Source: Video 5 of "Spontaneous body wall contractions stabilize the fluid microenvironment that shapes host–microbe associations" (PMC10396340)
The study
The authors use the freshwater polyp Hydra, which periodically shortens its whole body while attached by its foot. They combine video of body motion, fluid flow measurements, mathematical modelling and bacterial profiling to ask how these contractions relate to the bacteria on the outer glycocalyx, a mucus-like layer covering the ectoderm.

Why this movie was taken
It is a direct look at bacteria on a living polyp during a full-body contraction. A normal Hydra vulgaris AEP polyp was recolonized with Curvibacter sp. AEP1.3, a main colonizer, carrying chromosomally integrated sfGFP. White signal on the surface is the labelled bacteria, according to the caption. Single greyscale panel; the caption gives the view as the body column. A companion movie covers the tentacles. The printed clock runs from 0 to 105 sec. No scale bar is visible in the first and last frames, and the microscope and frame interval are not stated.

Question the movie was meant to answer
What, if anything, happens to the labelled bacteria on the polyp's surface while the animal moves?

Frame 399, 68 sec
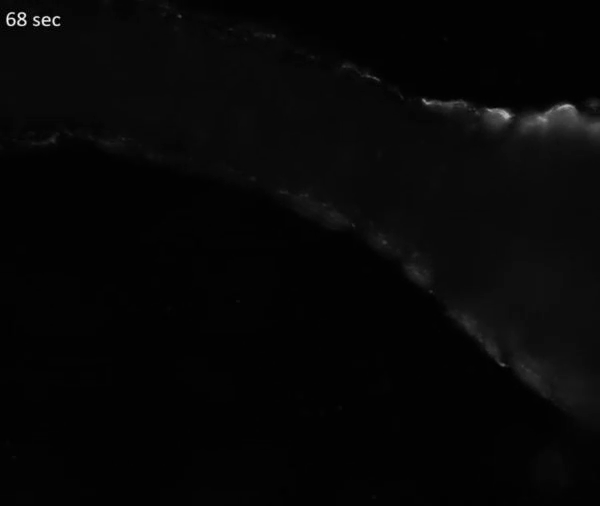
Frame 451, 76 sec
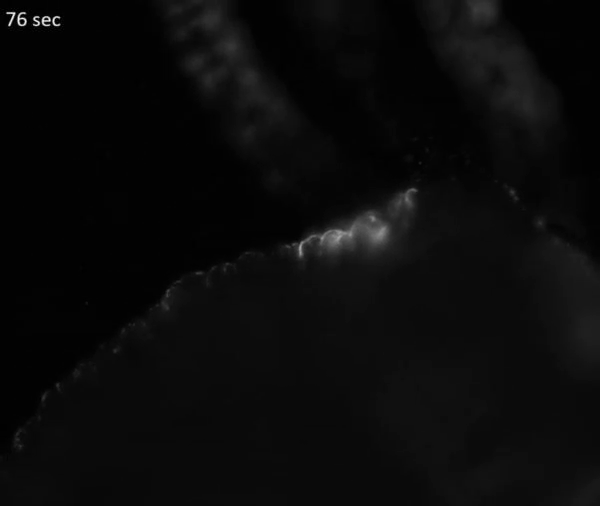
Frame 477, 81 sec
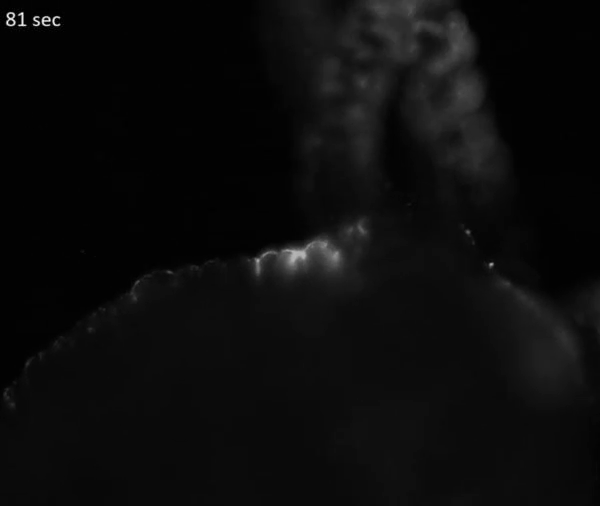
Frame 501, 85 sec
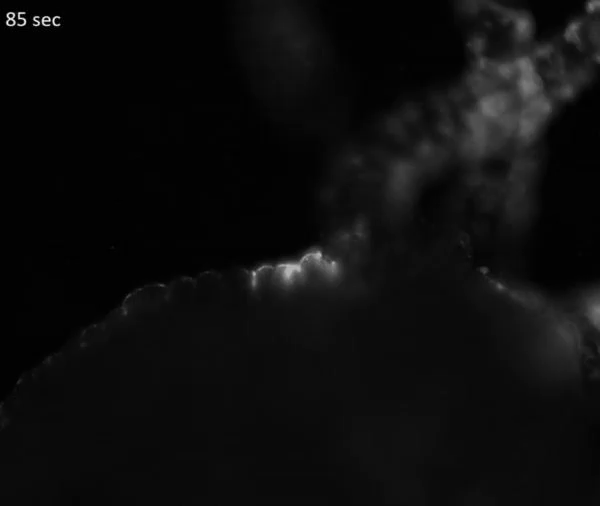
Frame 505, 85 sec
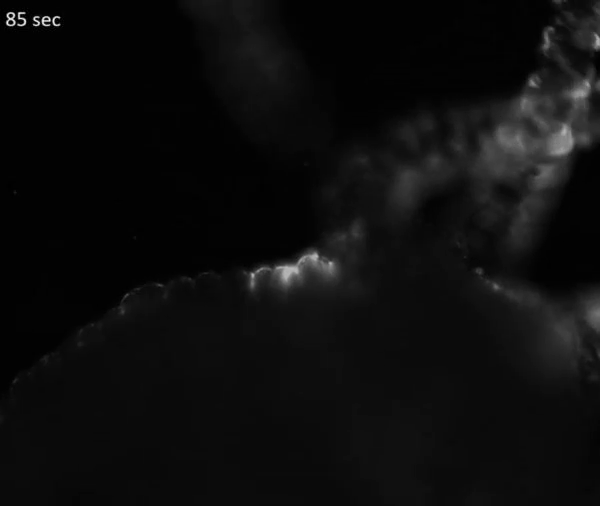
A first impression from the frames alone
Shortening turns the smooth colonized flank into a row of domes outlined by Curvibacter. Seen: from about 66-68 sec the colonized edge becomes scalloped, and by 72-85 sec it is a row of arcs with clefts between them; the arcs keep their order. Inference: ectodermal cells or small folds bulge as the wall shortens, and the glycocalyx with its bacteria follows. Bacteria on dome tops and in clefts would then meet different flow and exchange, a repeated micro-scale change of habitat that a smooth-body fluid model would miss.

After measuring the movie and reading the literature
Contracting Hydra buckles its bacterial coat into domes
In one contraction of one Hydra polyp, the outline of labelled bacteria on its flank changes within about five seconds from a nearly flat line into small arcs with bright spurs running inward, while the bacterial patches keep their order.

Hydra's outer cell layer carries a mucus-like coat in which Curvibacter lives. The source paper filmed labelled bacteria through a whole-body contraction to ask whether any are lost. The first reader noticed that the bacterial outline becomes a row of domes.

What cannot be tested comes first. There is one contraction of one animal. No membrane was labelled, no depth was recorded, and nothing measured flow in the clefts. What the domes are made of, and whether they matter to the bacteria, is therefore inference.

The change itself is there. In the extended animal, focused stretches of both flanks are flat bright lines or islands. At 68-70 s they ripple; by 71-72 s they are arcs with spurs pointing inward. I measured how much of the ridge signal lies more than 35 degrees off the local wall. All 11 contracted frames (0.34-0.49) exceeded all 21 focused extended frames (0.05-0.27); synthetic flat and scalloped lines gave 0.00 and 0.44. The gap survives other angles, smoothing and blur. Over the same seconds two neighbouring patches drew together from about 75 to 25 px, read by eye, keeping their order.

Some results go the other way. The densest patch near the tentacles was already lumpy before shortening. The lower flank early in shortening scored 0.23-0.26, within the extended range. Upper-flank silhouette roughness did not rise. A spur counter found as many spurs on flat walls, so I report no dome spacing.

The best explanation is mechanical: a wall that shortens several-fold bulges or folds and its attached bacteria go with it. Only the timing supports shortening as the cause. Rotation or focus bringing other surface into view is less likely but not excluded.

The paper displays the domes without naming them. Figure 4 supplement 4g is a close-up of the contracted column with arcs and spurs; the text reports a stable pattern and no detachment. The nearest earlier work, PMC5861309, found Curvibacter lying along epithelial cell shapes and near folds, and suggested that constriction movements shape this pattern. What is left as new is the live passage from flat to domed wall.

So the observation stands for this one event, as a new view of a known relationship. The further idea, that tops and clefts exchange differently with water, has no measurement behind it, and whether the domes flatten again could not be seen.

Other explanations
1. Focus change revealing relief already present (about 8%). For: focus wanders, frames 381-391 show surface face-on, the top patch is already lumpy. Against: extended edges in focus are flat, and blur does not turn one state into the other.
2. Overlapping out-of-focus surfaces, or rotation bringing another strip of wall into view (about 9%). For: the column thickens and moves, and the source paper says contractions are often accompanied by axial rotation. Against: two patches followed in order by eye, with arcs steepening in place; continuous thin arcs in the authors' close-up. Not excluded: no 3D data.
3. Bacteria moving into clefts without relief (about 2%). Against: it takes about 5 s, patch order is kept, and the outer edge itself looks bulged. Whether clefts hold more bacteria cannot be told, since edge-on walls look brighter.
4. Compression or display artefact (about 1%). Against: the published figure shows it too.

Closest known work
PMC5861309 (opened; text, figures not seen) is the nearest. Same: it reports Curvibacter on Hydra in lines following epithelial cell shape, dense near the polyp's 'folding molds', and suggests constriction movements cause the pattern. Left as new: the live sequence from flat wall to domes in one contraction; no such time course appeared in the passages read.
PMC10396340 (source, opened): shows the contracted state but does not discuss it.
PMC3531485 (opened by search words only): Hydra cuticle composition; nothing on contraction relief in the passages returned.
PMC11925399 (opened by search words only): ectodermal contraction and cell stretching in regenerating Hydra, no bacteria in the passages returned.
PMC5576072, PMC7452734 (not opened).

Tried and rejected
- Silhouette roughness: did not rise on the upper flank. On the lower flank it rose from 0.77 to 1.37 early in shortening. Haze in front of the edge probably dominates the upper value (inference), so it is not counted for the finding.
- Inward-spur counter: as many or more on extended walls. Failed its control; no dome spacing is reported.
- Ridge depth range: extended 2-6 px in frames 53-71 but 4-14 px at 283-301, overlapping the contracted range; disturbed by haze, not used.
- Micrometre conversion: figure bars appear inconsistent.
- Flattening on re-extension: not testable; the score is still 0.37 at 513-561 and the flank then leaves the clear view.
- Not run: 3D or membrane label, same-tissue scoring by automatic tracking, Videos 1-3.

